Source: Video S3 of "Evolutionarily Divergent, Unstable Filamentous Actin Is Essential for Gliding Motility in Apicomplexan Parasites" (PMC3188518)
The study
The authors ask how the sequence of actin in apicomplexan parasites affects its filaments and gliding, the actin-dependent movement these parasites use. They swap residues of Toxoplasma gondii actin (TgACTI) for those of mammalian muscle actin and express the altered actin in the parasite.

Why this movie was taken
It is one of a set comparing gliding in parasites expressing an added wild-type or altered actin; this one concerns circular gliding. The parasites (RH strain tachyzoites) keep their own actin and carry a second copy with glycine 200 changed to serine (DD-G200S). The copy is fused to a degradation domain, so it accumulates only when the compound Shield-1 is present; here Shield-1 was given for 40 h. Parasites were then placed in Ringer's solution on uncoated glass coverslips. Greyscale, single panel, no fluorescent marker described; the optical contrast method is not stated. One frame per second for 60 s (exposures 50–100 ms). No scale bar or clock in the frames shown.

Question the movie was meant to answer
How do parasites expressing this altered actin move on glass over one minute, in path, speed and continuity?

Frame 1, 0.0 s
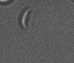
The cell is a Toxoplasma tachyzoite, a crescent-shaped parasite lying bowed against bare glass, with its curved body in clear profile and part of what is probably another parasite at the field's edge. Tachyzoites have no cilia and do not crawl by changing shape. From other work, they glide: adhesins secreted at the apical end grip the substrate, and myosin A, anchored in the inner membrane complex beneath the plasma membrane, pulls on actin filaments coupled to those adhesins. Rearward transport of the adhesins drives the cell forward, and a curved, rigid body lying on its side typically travels in counterclockwise circles [PMC3906025].

Toxoplasma actin filaments turn over much faster than muscle actin, because subunits dissociate and exchange nucleotide quickly (PMC10902351), so force depends on filaments being assembled and lost in the right place and time. Here Shield-1 has let G200S actin accumulate beside the native protein. Serine is the muscle-type residue at a contact between subunits along a filament strand, as shown for the related malaria actin [PMC10019781], and probably stabilises filaments; the test is whether the mixed pool still supports steady, directed motion.

At this moment the parasite keeps its normal crescent form, so the altered actin has not grossly deformed it. One frame cannot show whether it is gliding or firmly attached, nor which tip is apical; no trail is visible on the glass.

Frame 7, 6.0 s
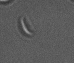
The parasite is gliding along a circular arc, so the mixed pool of native and G200S actin can drive at least a short run of directed movement. It advances about 0.6 of a body length in 6 s, turning about 43° counterclockwise as viewed, while its neighbour stays put, which argues against drift or flow. The leading tip is now identifiable and is probably the apical end, since tachyzoites glide apical end first.

The crescent keeps its shape as the rear tip roughly follows the curve the body occupied, straying outside it by less than a tenth of a body length. That fits a stiff cell, held by its cortical microtubules, being pulled along attached adhesins rather than pivoting about one tip.

Progress is uneven but does not stop: the parasite moves fastest between 1 and 2 s, almost a fifth of a body length in that second, then continues at roughly a third to half that pace. The number of engaged motors or adhesin contacts probably varies from second to second. Wild-type gliding can also be irregular, so this unevenness alone cannot be blamed on G200S.

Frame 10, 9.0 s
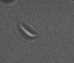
The parasite keeps gliding along the same counterclockwise arc, so the motor still supplies directed force. It turns about 23° and advances roughly 0.3 of a body length, slower in the first second and about twice as fast in the next two. Assuming a typical 7 µm body, that is near 0.7 µm/s. A parasite carrying the wild-type copy, circling in the companion movie, covers about 0.18 body lengths per second on average, against about 0.10 here; without a scale bar and with one cell each, this is only a rough comparison.

The rear tip now swings outside the curve the body occupied at 6 s, by about an eighth of a body length, while the front advances close to its heading. This qualifies my earlier note that the rear follows that curve: the parasite partly skids toward its convex side. Adhesion is probably stronger toward the front or middle, with a loosely held rear. A neighbour at the field's edge shifts slightly the other way, so drift does not explain the parasite's advance. Neither slowness nor skidding can yet be assigned to G200S.

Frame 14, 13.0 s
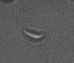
The parasite sustains circular gliding in the same direction, so the pool of native and G200S actin still delivers directed force after 13 s. It advances a little under half a body length and turns another 24° counterclockwise, bringing the total close to a quarter circle. Turning is slow for the first 2 s and then roughly doubles in rate. This could reflect more motors or adhesin contacts sharing the load, but such variation also occurs in normal gliding. On the same assumed 7 µm length, the average speed is roughly 0.8 µm/s.

The front advances along its own heading, and the rear now stays close to the former body curve, so the skid noted at 9 s has lessened and was probably a passing loss of rear grip. The path radius is about 0.8 to 0.9 of a body length, similar to the curvature of the crescent itself. That supports a rigid, cortex-supported body setting the circle while actomyosin sets the pace.

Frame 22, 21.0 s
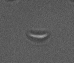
The parasite stalls about 100° round its circle: propulsion has stopped while the body apparently stays attached. It first continues counterclockwise, turning roughly 12–15° and advancing a little over a quarter of a body length by 16 s, with most progress in the first second. From 16 to 21 s, neither tip advances measurably and its heading barely changes. One edge neighbour shifts slightly, so tiny slips relative to the glass could be missed.

The crescent stays on its side without swinging or drifting away, suggesting that adhesins still grip while myosin A no longer moves them rearward productively. The mixed actin filaments may be turning over too slowly or be badly placed for the motor. Alternatively, calcium signalling may have dipped, reducing motor activity and adhesin secretion, or adhesins may not have been shed at the rear.

This is the first full stop in the movie, so movement now looks episodic rather than sustained. That fits impaired actin dynamics, but wild-type tachyzoites also pause: the parasite carrying the wild-type copy in the companion movie nearly halts for about 5 s before moving on. Only the comparison can implicate G200S.

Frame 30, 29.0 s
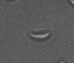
The parasite stays stalled until about 26 s, then begins to creep forward, so its motor can re-engage after roughly 10 s without measurable progress. By 29 s it has advanced only about a tenth of a body length and its leading tip has swung about 5° further counterclockwise. It restarts in the same direction with its crescent intact, so polarity and adhesion probably survived the pause, and what returned was productive coupling of myosin A, actin and adhesins. Slow clearance of stabilised filaments could explain the delay, but so could a renewed calcium signal or release of a stuck rear adhesion.

Two other bodies, probably tachyzoites, come into view from opposite sides of the field, while the neighbour on a third side barely shifts. Bulk drift therefore cannot explain all these movements, though the newcomers could be gliding or merely floating. If they are gliding, the stall was individual to this cell rather than shared by the culture.

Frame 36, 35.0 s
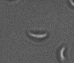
The central parasite has not kept up its restart. Instead of advancing counterclockwise, it slips rearward by roughly a seventh of a body length and turns back about 8°, mostly in the first 2 s and the last second, which returns it to where it stalled. My 29 s reading of productive re-engagement was therefore too strong. A fixed neighbour at the field's edge does not move with it, so drift of the whole field does not explain the slip. Its adhesins probably hold it loosely without the motor moving them rearward, so elastic recoil or slight flow can shift it. A short motor-driven reversal is also possible: in other work, stabilising actin makes tachyzoites glide back and forth more often (PMC11631758), and G200S may stabilise filaments.

One newcomer now proves to be a crescent-shaped tachyzoite, travelling steadily lengthwise by a little under one central-parasite body length in 6 s, or about 1 µm/s on the assumed 7 µm. Its body rocks on the way, with its concave side facing away from the central cell, so it may be gliding helically. It is probably under its own power, since the upper neighbours shift only slightly. If so, the same induced culture can support faster motion, and the central cell's stall is individual, not an inevitable result of G200S.

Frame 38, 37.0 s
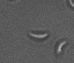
The newcomer keeps travelling toward the level of the central cell, covering about 0.35–0.4 of that cell's length in 2 s, near 1.3 µm/s on the assumed 7 µm. It also turns roughly 30° clockwise, mostly in the last second, when its rear swings outward faster than its front advances. Contact is probably firmer toward the front, so the loosely held rear skids. A clockwise in-plane turn differs from the central cell's counterclockwise circling and from the circular gliding usually described in tachyzoites. It could belong to helical gliding, in which the body also rolls about its long axis, and the newcomer's shorter profile suggests tilt. The rear swing makes partial floating a real alternative, so my earlier inference of self-propulsion is less secure.

The central parasite nudges forward by no more than a twentieth of its length, with no clear turn. It remains attached and essentially stalled, recovering only part of its backward slip, which does not yet show renewed motor drive.

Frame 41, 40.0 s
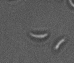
The central tachyzoite stays stalled, with neither tip moving measurably over these 3 s. It keeps its crescent shape and heading while another body moves nearby, so adhesion evidently persists without productive actomyosin transport.

The newcomer slows and moves mostly sideways, convex side first, toward the central cell. It covers about a fifth of that cell's length, near 0.5 µm/s on the assumed 7 µm. Its axis rocks roughly 10° back, then about 20° clockwise by 39 s. At that moment its profile is shorter and straighter and its rear end briefly flares bright, probably because the body tilts and lifts that end out of focus. By 40 s it lies flatter again.

Apical-led gliding should carry a cell along its long axis, so this sideways motion weakens my earlier inference of self-propulsion. A tachyzoite rolling over in helical gliding could do this, but so could a loosely tethered or floating cell. The newcomer is therefore poor evidence that this culture glides fast.

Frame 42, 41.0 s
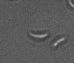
The newcomer now pivots rather than glides. Its rear sweeps about a fifth of the central cell's length toward that cell while its front shifts less than a third as far, turning the body about 15° further clockwise. The front is therefore probably gripped by adhesins and the rear loosely held, which supports the uneven contact suggested at 37 s. The rear end still looks bright and slightly knobbed, so it is probably tilted out of the focal plane.

Flow pushing a tethered cell could produce this swing, as could the roll of helical gliding. In other work, tachyzoites also twirl clockwise while standing on their posterior end. If this is an early twirl, my front and rear labels would be reversed, but the body has not stood upright.

The central tachyzoite keeps its place, heading and crescent shape despite this nearby motion. Adhesion persists, and nothing suggests that its actomyosin drive has returned.

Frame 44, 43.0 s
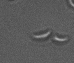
The central tachyzoite resumes circular gliding after about 25 s of stalling, so its myosin A, actin and adhesins are probably coupled productively again. It advances roughly a sixth of a body length and turns about 14° counterclockwise, mostly in the first second, and its rear tip nearly follows the former body curve. The fixed neighbour on one side does not move with it, so drift is unlikely. It keeps its original direction and curvature, so the pause spared its polarity. However, the step begins just as the newcomer swings in to within about half a body length, so a push from the fluid the newcomer displaces cannot be excluded. The earlier restart at 26 s failed, so this one may not last.

The newcomer rolls about its long axis: its bend straightens in profile and then reappears facing the opposite way, while its rear sweeps upward and its front shifts little. Such a flip is typical of helical gliding and makes that reading more likely than the twirl I raised at 41 s. With little lengthwise progress, a tethered cell turned by flow remains possible. The two cells pass close without visibly overlapping, and they turn in opposite senses, so uniform flow is unlikely to explain both.

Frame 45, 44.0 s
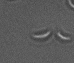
The central tachyzoite's restart does not carry into this second: its leading tip gains no ground, its heading holds, and any rearward shift is too small to measure. Productive coupling of myosin A, actin and adhesins again looks brief, although one second cannot separate a new stall from normal unevenness.

The newcomer moves away from the central cell by roughly a quarter of that cell's length, mostly sideways with its concave side leading, and turns another 15–20° clockwise. Both ends shift, the rear about twice as far as the front, so the front grip I inferred earlier has probably slipped or moved. Its bend keeps facing the same way, so no further roll is evident. This could be the sideways phase that follows a helical flip, but motor-driven gliding should carry it more lengthwise, so a loosely attached cell swung by local flow remains equally plausible.

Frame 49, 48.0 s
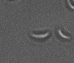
The central tachyzoite fails to hold its restart. It keeps its place for 1 s, then slides back along its own curve by about a sixth of a body length, turning about 14° clockwise by 47 s before recovering about 4° and less than a tenth of a length. At 47 s it lies where it was before the step at 41–43 s, so my account of resumed productive gliding there was too strong. As after the 26 s restart, a short advance ends in backslip. Adhesins probably keep the cell on the glass while myosin A cannot sustain a pull against them, perhaps because its actin tracks are badly placed or turn over poorly. Recoil or local flow could then push it back, or the motor could briefly pull the other way. The fixed neighbour shows no matching shift, so drift does not account for it.

The newcomer rocks without travelling: it swings roughly 25° clockwise in the first second, then gives back about half. Its bend keeps facing the same way, so no second helical flip supports gliding, and a loosely tethered cell nudged by fluid now seems likelier.

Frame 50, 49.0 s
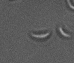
The newcomer is carried bodily sideways, which fits a weakly held or floating tachyzoite better than one gliding under its own motor. Both of its ends shift together by about an eighth of the central cell's length, concave side first, with almost no turn. Myosin A pulling on apical adhesins should move the cell along its long axis, and a cell tethered at one end should swing about that end. My 48 s picture of a loosely tethered cell therefore needs loosening: any grip has slipped, or stretches enough to let the whole body move. The sideways phase of a helical roll remains possible, but its bend does not flip.

The central tachyzoite holds its place. Its leading tip edges forward by no more than a twentieth of its length and its rear stays put, too little to count as a restart. If local fluid is moving the newcomer, the central cell's adhesins resist it, so weak propulsion rather than lost attachment still best explains its stall.

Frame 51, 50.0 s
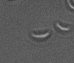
The newcomer shifts abruptly, by almost a third of the central cell's length in 1 s, or about 2 µm/s on the assumed 7 µm. Part of this runs along its axis and part sideways, concave side leading, while it turns roughly 20° counterclockwise, reversing its earlier clockwise sense. Its lengthwise progress leads with the end nearer the central cell, which I had inferred to be the rear. Gliding tachyzoites lead with the apical end, so either that labelling was wrong or this is passive transport. With both ends moving together and no flip of its bend, a poorly held cell carried by fluid remains the likelier reading, but a brief helical surge is possible, so its speed says little about actomyosin.

The central tachyzoite holds its place, heading and shape, and the upper neighbours barely move, so bulk drift is not responsible. Its adhesins evidently keep their grip without productive motor output.

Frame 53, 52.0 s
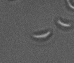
The central tachyzoite begins another forward step, so its myosin A, actin and adhesins are probably pulling productively again after the backslip. It advances just under a tenth of its length and turns about 7° counterclockwise, mostly in the last second, with the rear tip nearly following the former body curve. The upper neighbour shifts slightly the other way, so drift does not explain the advance. The original direction returns once more, which suggests that polarity survives while force production is intermittent. The two earlier restarts failed, so this may be only another brief engagement.

The newcomer first moves lengthwise away from the central cell, reversing its lengthwise direction at 50 s, then shifts sideways, concave side first, by roughly a fifth of the central cell's length. It rocks only a few degrees and its bend does not flip. Such a quick reversal makes the helical surge I allowed at 50 s less likely than passive movement of a poorly held cell.

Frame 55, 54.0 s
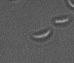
The central tachyzoite adds only a small step and then stops, so productive pulling by myosin A again lasts little more than a second. Between 52 and 53 s it turns about 5° further counterclockwise and its leading tip gains roughly a twentieth of its length. Over the next second its position and heading hold. This time no backslip follows, so the small gain survives for now, probably because its adhesins keep their grip once force fades. The upper neighbour nearest the newcomer shifts slightly in the last second, while the other shows no clear movement.

The newcomer pivots nearly 30° counterclockwise by 53 s, its far end swinging while the end nearer the central cell moves little. It then slides lengthwise toward that cell's side by about a quarter of that cell's length, reversing its lengthwise direction once more. Its bend flattens, probably through tilt or partial roll, but does not flip. Alternating swings and reversals still fit a poorly held cell moved by fluid better than apical-led gliding, although the start of a helical roll remains possible.

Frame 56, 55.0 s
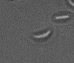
The newcomer is carried sideways while rolling about its long axis, and this again looks more like a poorly held tachyzoite than one gliding apical end first. Both ends move away from the central cell together, by about a fifth of that cell's length in 1 s (near 1.5 µm/s on the assumed 7 µm), with little lengthwise progress and only a few degrees of turn. Its shallow bend disappears and the profile becomes almost straight. The stiff cortex makes real straightening unlikely, so the curve has probably rotated to point toward or away from the glass. This is also how the middle of a helical flip would look; a bend reappearing on the opposite side, followed by a lengthwise advance, would favour gliding.

The central tachyzoite keeps its position and heading, so its last small gain persists without backslip. Its adhesins probably still grip, but no new productive pull by myosin A is evident. The upper neighbour shifts much less than the newcomer, so uniform drift cannot explain the newcomer's displacement.

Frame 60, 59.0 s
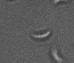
The central tachyzoite keeps most of its small gain of 52–54 s: its heading relaxes about 5° clockwise by 58 s and its leading tip swings back by roughly a twentieth of a body length, while the body as a whole barely moves. Unlike the two earlier restarts, this advance is not undone by the end of the movie, so adhesins and motor can still add a lasting step. The steps are small, though. Since it stalled at about 16 s, the parasite has netted only about a quarter of a body length and 15° of turn. Poorly turned-over G200S-containing filaments could explain this, though only the comparison strains can show it.

The newcomer's bend reappears at once with its concave side toward the central cell, completing a roll, as it leaps sideways by about half the central cell's length in 1 s. It then turns for a second with little travel and is carried on to the field's edge, partly along its axis and led by the end I had called the rear. The edge neighbour vanishes during the leap, and a blurred, probably floating tachyzoite later enters from the opposite side heading broadly the same way. Local flow carrying weakly held cells is therefore likelier than helical gliding, although the roll leaves helical gliding possible.

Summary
Tachyzoites glide when myosin A pulls fast-turning-over actin filaments, coupled to surface adhesins, rearward along the cell. Here that actin is a mix of native and G200S protein. From 0 to about 16 s, the central parasite followed a counterclockwise arc. It turned about 100° and covered about 1.6 body lengths, unevenly but without stopping, with a skid of its rear around 9 s. It then stalled but stayed attached. Small advances followed, always in the original direction. Those at 26–29 and 41–43 s were wholly undone by backslip. A third, built up between 47 and 53 s, was mostly kept, losing only about 5° of turn. From the stall to 59 s the net gain is about a quarter of a body length and 15° of turn. A second parasite entered by 29 s, rolled twice (at 42–43 and 55–56 s), swung and slid sideways, and reached the field's edge by 59 s. It was probably carried by flow, though helical gliding is not excluded.

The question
The movie answers this partly. One DD-G200S parasite can glide in a circle: between 0 and 29 s it completes a little over a quarter turn on an arc about 0.8 body lengths in radius. Its active speed is about 0.10 body lengths per second, or roughly 0.7 µm/s assuming a 7 µm body. Continuity is poor: after 16 s it shuttles over about a quarter of a body length and never completes a circle. In the companion movie, a parasite carrying the wild-type copy turns almost two full circles in the minute at about 0.18 body lengths per second. It also nearly halts once for about 5 s, but its heading never turns back. This suggests that G200S does not abolish force production but may make it hard to sustain. One cell per condition, without a scale bar, cannot establish that; many cells and no-Shield controls are needed.

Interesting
1. Each restart keeps its direction, and two of three end in complete backslip. Polarity and adhesion may persist while motor pull fails, with elastic recoil pushing the cell back. Alternatively, stabilised filaments may let the motor pull both ways: in other work, stabilising Toxoplasma actin makes it recirculate and favours back-and-forth gliding (PMC11631758). I am moderately sure of the pattern and unsure of the cause, since flow, or the close passage of the second parasite at 41–43 s, could contribute. Bead-fixed drift correction, an optical trap, and live imaging of actin and calcium during stalls would help separate these.

2. Early on, the path curves much as the body does, and the rear skids once. The stiff cortex may set the circle while grip varies along the cell. I am moderately sure. Total internal reflection or interference imaging of contacts, and mutants with altered body curvature, would test it.

3. The central cell stays put while nearby cells are swept past. Adhesion may therefore differ between cells, perhaps through microneme secretion or G200S level. My confidence is low, because those cells may never have attached, or may be trying to glide helically. Controlled flow with adhesin staining and single-cell measurement of the DD-tagged actin could test this.

